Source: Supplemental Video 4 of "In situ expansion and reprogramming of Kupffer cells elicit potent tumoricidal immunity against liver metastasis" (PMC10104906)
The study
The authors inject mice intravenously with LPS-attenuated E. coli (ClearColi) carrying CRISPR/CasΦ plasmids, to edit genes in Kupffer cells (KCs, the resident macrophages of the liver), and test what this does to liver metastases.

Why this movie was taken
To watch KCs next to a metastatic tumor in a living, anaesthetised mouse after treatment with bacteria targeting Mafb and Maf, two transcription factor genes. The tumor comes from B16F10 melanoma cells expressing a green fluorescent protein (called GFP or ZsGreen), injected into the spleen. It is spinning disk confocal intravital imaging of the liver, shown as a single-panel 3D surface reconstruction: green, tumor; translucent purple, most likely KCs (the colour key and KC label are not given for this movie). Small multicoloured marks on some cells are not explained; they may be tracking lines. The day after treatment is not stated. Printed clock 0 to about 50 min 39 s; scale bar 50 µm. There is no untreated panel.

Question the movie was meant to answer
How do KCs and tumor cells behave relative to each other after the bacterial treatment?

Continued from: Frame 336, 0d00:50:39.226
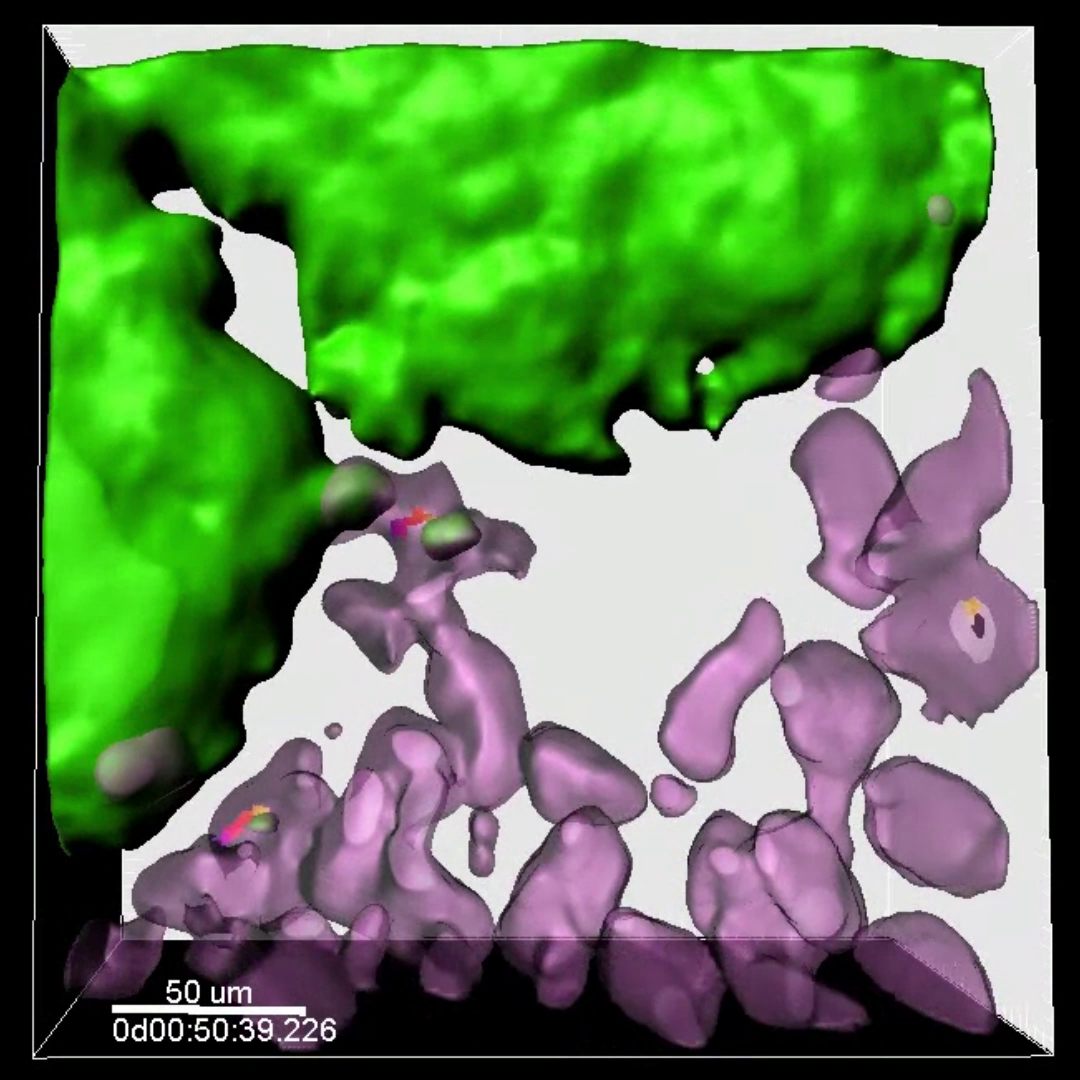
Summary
Kupffer cells (KCs) are liver macrophages that normally sit anchored in sinusoids and sample passing or adjacent material. Here, TIM4-labelled KCs lie beside a large melanoma and mostly hold position; their shared movement of about 10-18 µm is largely tissue drift. At 0 min, a tumor projection overlaps one branched KC. By 5 min 39 s, a separate tumor-positive bead about 5 µm wide appears within that cell's outline. It enlarges at each time point from 20 to 30 min, is replaced by a strand joined to the tumor at 35 min 39 s, separates again at 40 min 39 s, and is compact and about 14 µm wide at 50 min 39 s. A second KC carries a speck that shrinks at 20 min, flickers, and is back near the same place in the cell by 45-50 min, so it is probably one dim fragment. Uptake could explain these associations, but thin melanoma processes or debris crossing the detection threshold could too. The tumor margin grows more jagged, with no clear loss of bulk.

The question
The movie answers this partly. KCs stay largely in place, without visible migration toward the tumor, while tumor-positive material stays with or recurs in at least two of them (15 min 39 s and 50 min 39 s show both). The bead is always seen through the branched KC's surface, so it lies inside or behind that cell. The authors call this nibbling, and the bead's growth fits that, but uptake is not established: no complete engulfment is seen and the bead reconnects at 35 min 39 s. Tumor killing or shrinkage is not shown. Nothing here can be credited to Mafb/Maf targeting, because there is no untreated panel or editing marker. In another movie of the study, 5 h after tumor inoculation with no treatment named, a tumor-positive thread already runs between a tumor cell and a KC, so such contact may not need editing.

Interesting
1. The KC at the upper tumor's far edge shrinks from view between 0 and 35 min as the tumor edge shifts over its position. It may be entering, or being covered by, the lesion. Confidence is low, since depth change could do this. Optical sections with a vessel label would test it.

2. The upper tumor margin forms fingers between 25 and 50 min, one briefly separating near 45 min with no visible KC touching it. The melanoma may be actively protruding. I am moderately sure the outline changes, less sure it is motility. Membrane-labelled tumor cells, imaged every few seconds, would help.

3. A small TIM4-positive body appears at 35 min in the open zone between the branched KC and the KC nearer the lower tumor mass, and stays to the end at up to about 5 µm wide. It could be the tip of a KC process reaching into that zone, or a cell coming into depth. I am sure it appears, but confidence in its cause is low; raw sections at shorter intervals would separate these.

